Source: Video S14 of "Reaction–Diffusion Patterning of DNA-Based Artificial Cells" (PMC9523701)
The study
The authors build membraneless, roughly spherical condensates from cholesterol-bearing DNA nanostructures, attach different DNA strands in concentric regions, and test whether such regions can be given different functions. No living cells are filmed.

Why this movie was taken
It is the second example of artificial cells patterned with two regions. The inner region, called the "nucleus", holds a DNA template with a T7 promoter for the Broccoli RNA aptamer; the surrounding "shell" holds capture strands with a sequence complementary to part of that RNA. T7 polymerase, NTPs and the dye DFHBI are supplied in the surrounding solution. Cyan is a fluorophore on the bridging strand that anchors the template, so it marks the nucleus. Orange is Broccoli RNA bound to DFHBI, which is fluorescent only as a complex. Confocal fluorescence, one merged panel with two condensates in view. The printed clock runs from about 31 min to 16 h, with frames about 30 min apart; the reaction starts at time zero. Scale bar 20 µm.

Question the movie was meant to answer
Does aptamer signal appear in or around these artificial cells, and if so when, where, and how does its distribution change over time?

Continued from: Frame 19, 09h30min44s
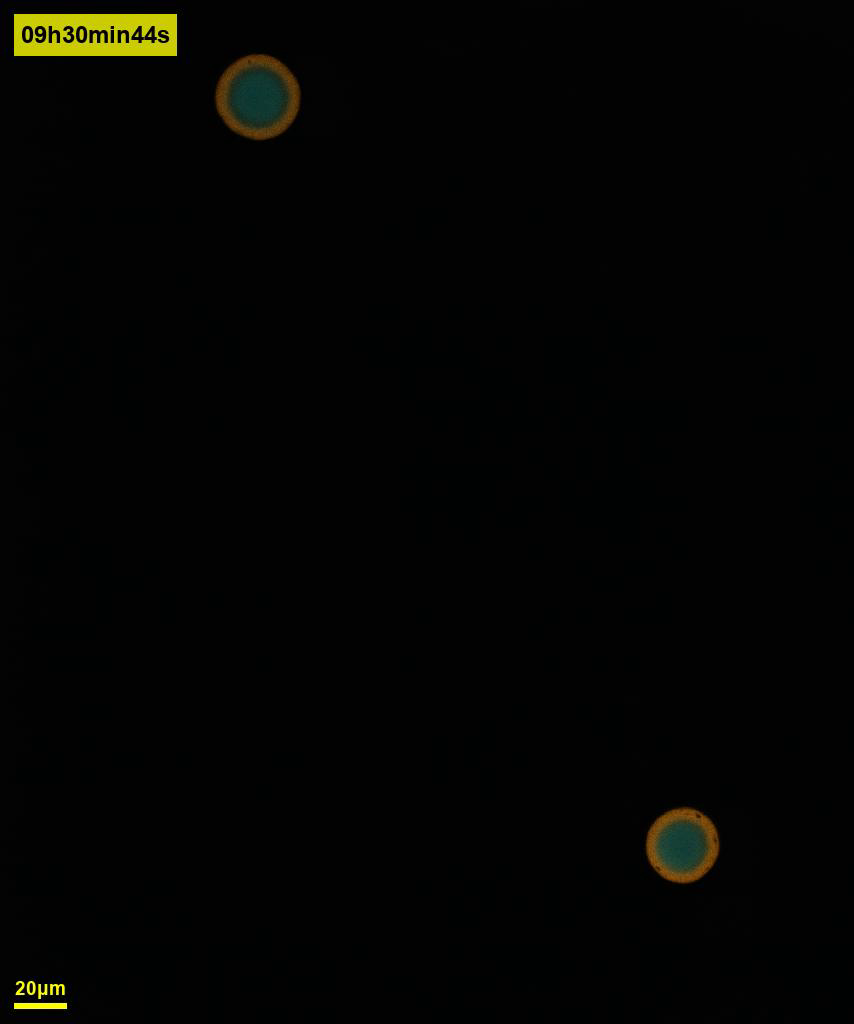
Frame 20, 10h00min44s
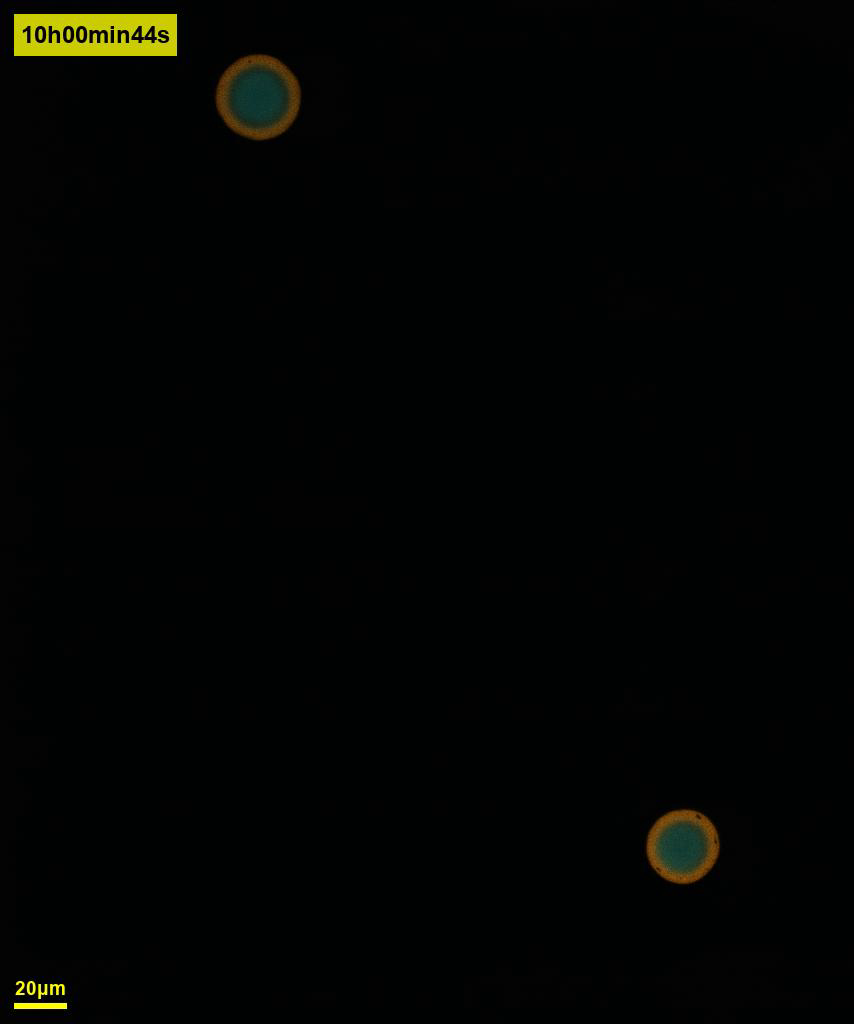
The artificial cells hold their plateau: over this half hour the shells gain no Broccoli RNA bound to DFHBI and lose only about 2% of peak brightness, and the upper cell stays dimmer. Binding, release and any bleaching are therefore nearly balanced, or new capture has stopped. The solution remains dark, so there is no visible leak of captured complex.

The lower shell's pockets remain open, in nearly the same places and with unchanged contrast. A freely flowing liquid would be expected to round up and close such gaps, so the DNA network is probably gel-like on this timescale. That would also help keep the two regions distinct: the bridging strand stays within the nucleus, and the weak aptamer tint over the core is unchanged. Both cells keep essentially the same size.

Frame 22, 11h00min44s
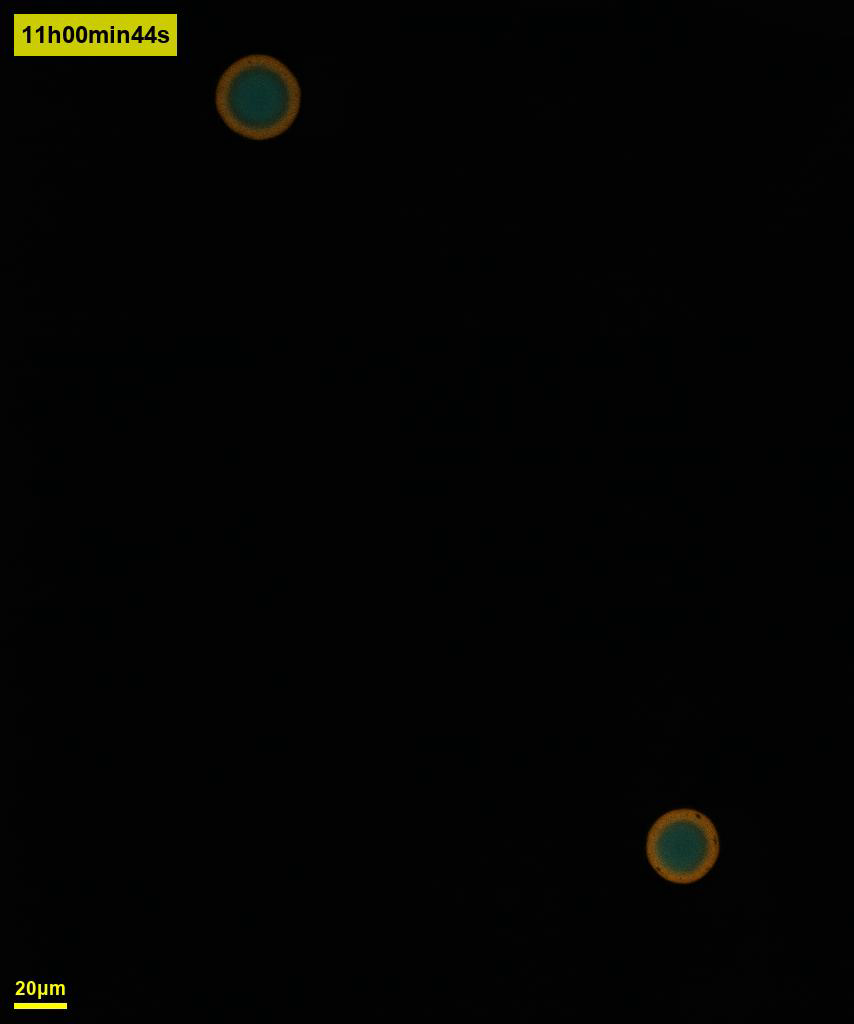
Both artificial cells hold the Broccoli RNA they have captured without adding more, but their aptamer-DFHBI signal eases down by about 4 to 5% over this hour. Inner, middle and outer shell all dim by a similar proportion and the boundary stays sharp, which argues against RNA leaking from the edge or breakdown of the network. Condensates in another field (Video S13) dim over the same hour too, so the cause is probably shared, such as excitation light, bleaching or DFHBI supply, and not a change in these two shells.

The lower shell's pockets remain in the same places with the same contrast, which again fits a gel-like network that does not flow to close gaps. The nucleus keeps its width while its bridging-strand signal fades slightly, and the weak aptamer tint over its core does not grow. Production and storage therefore remain spatially separate, but whether transcription continues unseen is still open.

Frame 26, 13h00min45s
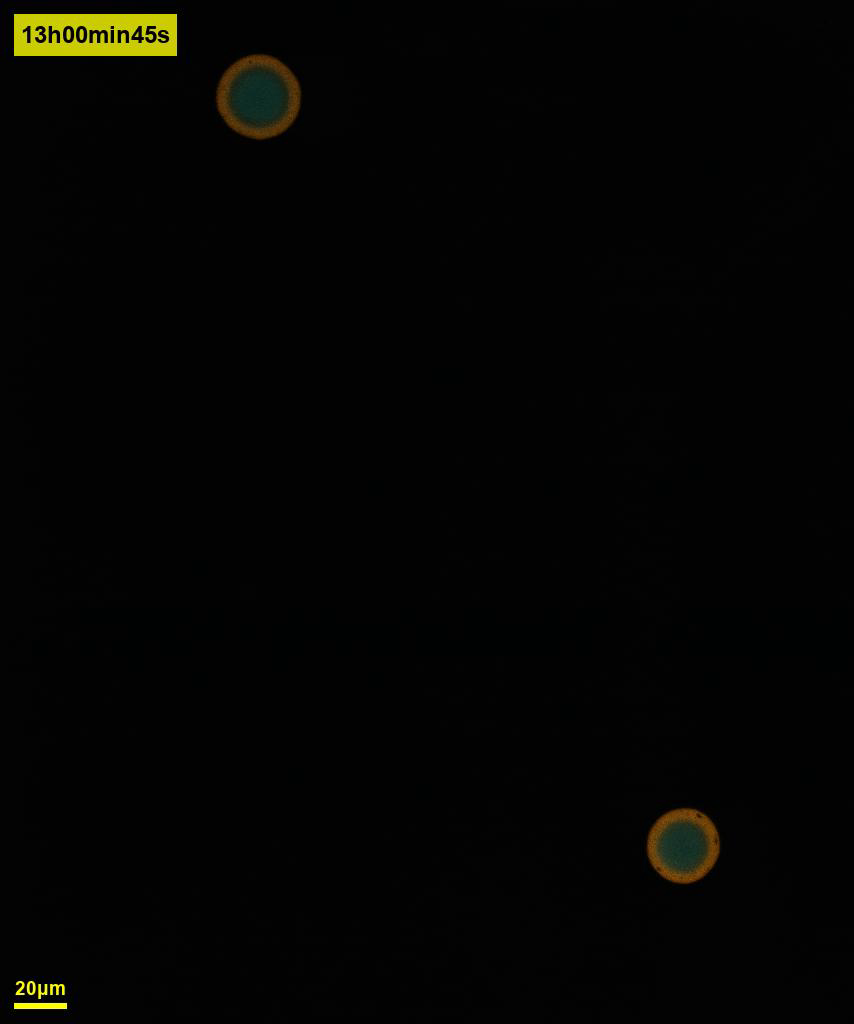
The artificial cells go on storing Broccoli RNA without a visible net change. Over these two hours, the aptamer-DFHBI signal in both shells is flat, the slight dimming of the previous hours having stopped; diameters stay constant and the solution remains dark. Loading has been over for about 4 h, so the captured RNA is neither leaving nor being degraded fast enough to notice, as expected for a stable RNA-DNA hybrid.

The bridging-strand signal dims slightly again in both nuclei, without spreading into the shell. If bleaching causes this, the steadier shell has a likely explanation: with the related Spinach aptamer, DFHBI leaves under strong light and fresh dye can rebind and restore the signal (PMC4661537), so lost dye can be replaced without any new RNA. A steady shell therefore does not require continuing transcription.

The lower shell's pockets persist in the same places, again fitting a gel-like network, and the weak aptamer tint over each core is nearly unchanged.

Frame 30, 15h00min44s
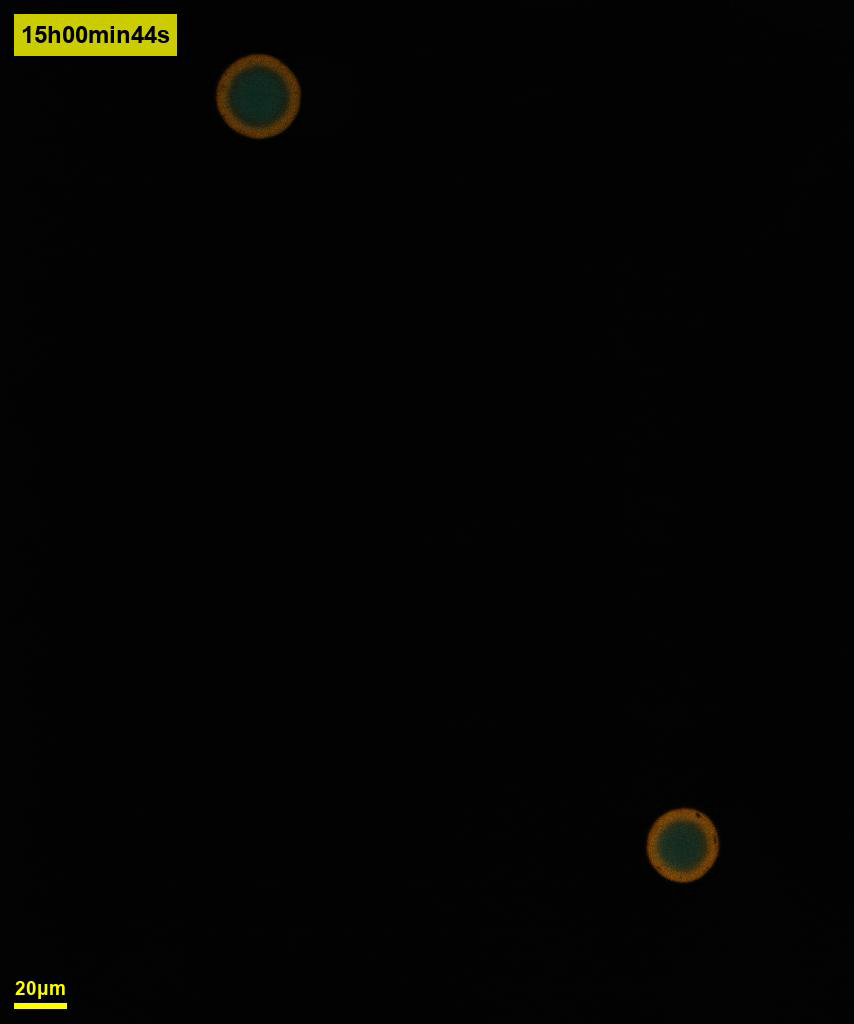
The artificial cells remain in storage mode, with no visible net gain or loss of Broccoli RNA over these two hours. The aptamer-DFHBI signal stays level in both shells, the upper one still dimmer, and both diameters are unchanged. Loading has now been over for about 6 h, roughly as long as the main filling phase took, so captured RNA is well retained. Nuclease damage or steady unbinding would probably have dimmed the shell or its outer edge by now, unless new transcripts are replacing what is lost.

The bridging-strand signal fades a little further in both nuclei without appearing in the shell. Aptamer light blends slightly into the lower nucleus's margin, but this probably stands out because the nuclear label is dimmer, rather than because RNA is moving inward. The lower shell's two more prominent pockets keep their places and contrast, so the network still behaves like a gel; a third on the far side looks fainter, probably through a slightly different optical section. A steady shell by itself cannot show whether transcription continues.

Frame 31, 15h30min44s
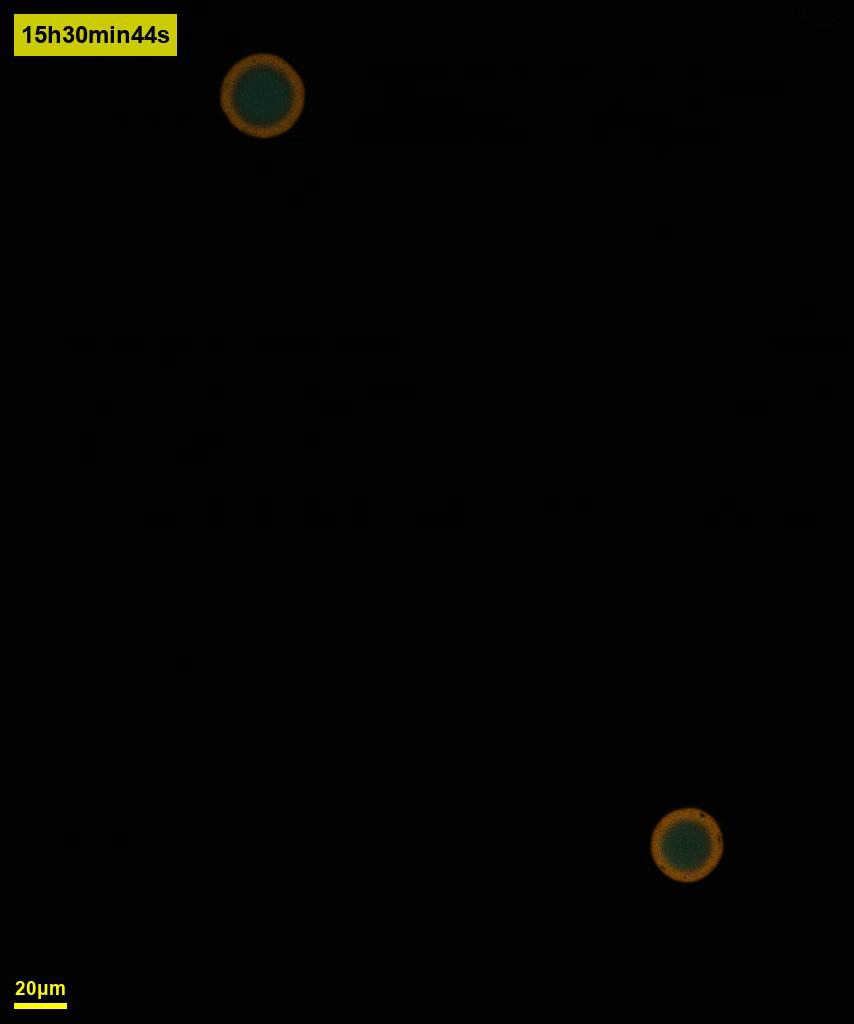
The artificial cells keep their stored Broccoli RNA through this half hour. The aptamer-DFHBI signal is level in both shells, the upper one still dimmer, and nuclear and overall diameters are unchanged. Binding and loss therefore remain balanced, or both have become negligible; loading has been over for nearly 7 h.

In the lower shell, the third pocket, on the side opposite the two more prominent ones, is a little easier to see again after fading over the previous two hours. It is not new: it was one of the gaps already visible at 5 to 5.5 h and has kept its place since. Both cells shift together by about the same small amount, so the sample or stage has moved, and a slightly different optical section through the same void is the likely reason for its return. The surrounding shell does not dim, which argues against RNA loss or network breakdown. The solution remains dark and the weak aptamer tint over each core is unchanged, so the nucleus and shell keep their separate contents.

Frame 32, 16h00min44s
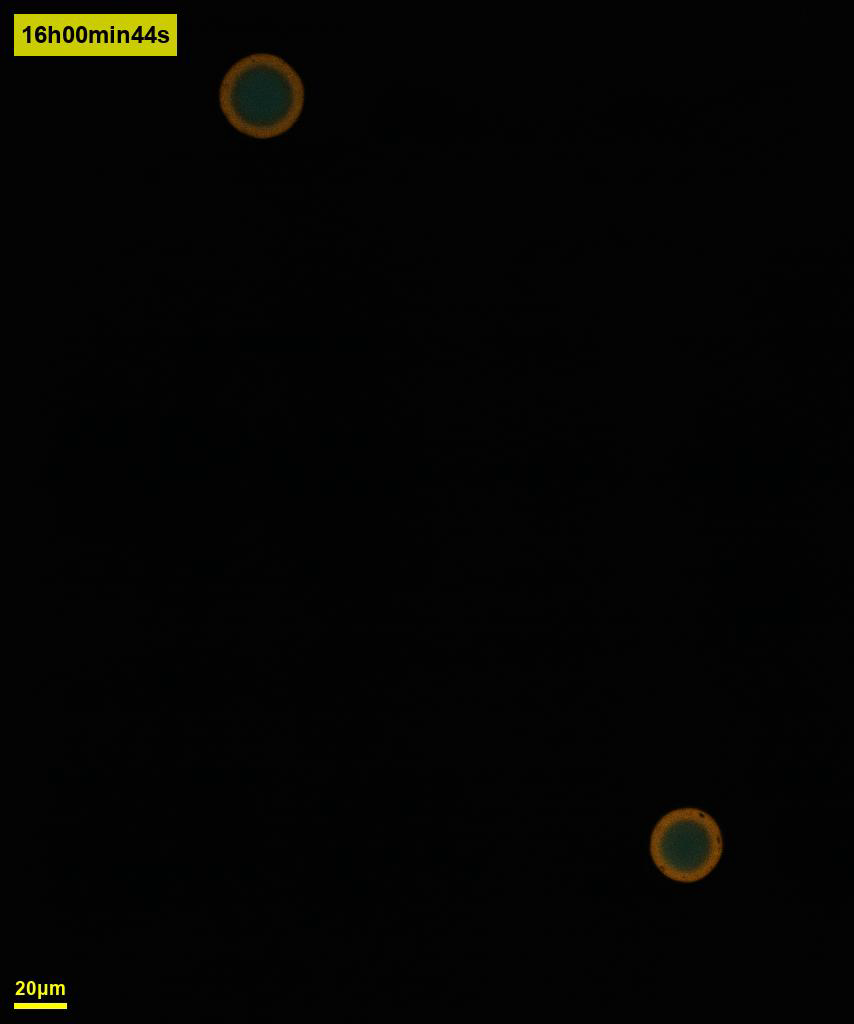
The artificial cells end the movie still storing their Broccoli RNA, with no visible net change over the last half hour. The aptamer-DFHBI signal stays level in both shells, the diameters hold, the weak aptamer tint over each core is unchanged and the solution stays dark.

In the lower shell, one of the two prominent pockets looks slightly darker and the third pocket on the far side slightly fainter. All three remain in place, so these flickers fit a changing optical section through lasting gaps, not voids opening or closing.

Over 16 h, signal was first detectable at about 1.5 h, filled the shell from the nuclear side outward until about 8.5 h, then stayed there after easing by about a tenth. That fits RNA made in the nucleus and captured by shell strands, although transcription itself was never seen. Filled sites are the likeliest reason loading ended, because the inner shell levelled off hours before the outer shell. A shell without capture strands, or fresh NTPs and polymerase added at the plateau, would test these points.

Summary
Each artificial cell is a membraneless DNA network with a nucleus carrying T7-driven Broccoli template and a shell carrying capture strands. T7 polymerase and NTPs should enter from solution, and RNA made in the nucleus should diffuse out, hybridise in the shell and make DFHBI fluoresce. Aptamer complex was undetectable at 31 min, first traceable at the nuclear edge of both cells at about 1.5 h, clear by 2.5 h, and formed a ring about 3 µm thick in the lower cell by 4 h. Both shells then filled from inside to outside, the loaded edge advancing by roughly 2 µm between 3 and 8 h. Total signal peaked at about 8.5 to 9 h, eased by 5 to 11% until 10.5 to 11 h and then held to 16 h. Nuclear width barely changed, and the bridging strand lost about 80% of its signal without spreading, most simply by bleaching.

The cells did not swell. In bright field (Video S16) the upper cell is about 34 µm across from first frame to last, so the apparent growth is RNA filling existing shell.

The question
Yes, aptamer signal appears, and the movie answers when and where clearly. It becomes detectable at about 1.5 h, concentrates in the shell around the nucleus, strengthens and extends outward (4, 5 and 6.5 h), covers the lower shell almost evenly by 8 h, then persists with little change (9.5 to 16 h). A weak signal over each core rises to about 15 to 20% of the shell's and follows it in proportion, so it is probably out-of-focus shell light, though some RNA in transit cannot be excluded. The solution shows no build-up.

The mechanism is answered only partly. Inside-out filling favours RNA made in the nucleus and captured as it leaves, over capture from solution. However, transcription was not seen directly, dilute free RNA would be invisible, and there is no control here without capture strands or polymerase.

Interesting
1. Captured RNA advances outward as a front in both shells. In the lower cell the zone beside the nucleus levels off at about 5 h, the middle at about 7 h and the outer zone at about 8.5 h. Inner sites probably fill first and later RNA passes them. I am confident of the spread and fairly confident of the cause, though uneven strand density could contribute. Vary capture-strand density: more sites should slow the front.

2. Dark pockets in the lower shell keep their places from 5 to 16 h, and bright field shows similar pockets in the upper cell's outer region from the start. They are probably solvent-filled voids in a gel-like network, though regions lacking capture strands would also stay dark in fluorescence. I am moderately sure. Label the DNA scaffold, take z-stacks, and test fluidity by photobleaching recovery.

3. What ends loading is probably local. Condensates with thinner shells in another recorded field (Video S13) were about 95% loaded by 6 h, when these were at about 70 to 80% and still gaining, so spent NTPs or dead polymerase cannot easily explain the earlier stop. The small dimming after 9 h occurs in both fields and so has a shared cause, perhaps light exposure or DFHBI. Confidence is moderate with few cells. Add NTPs, polymerase or DFHBI separately at the plateau, and measure RNA in solution.

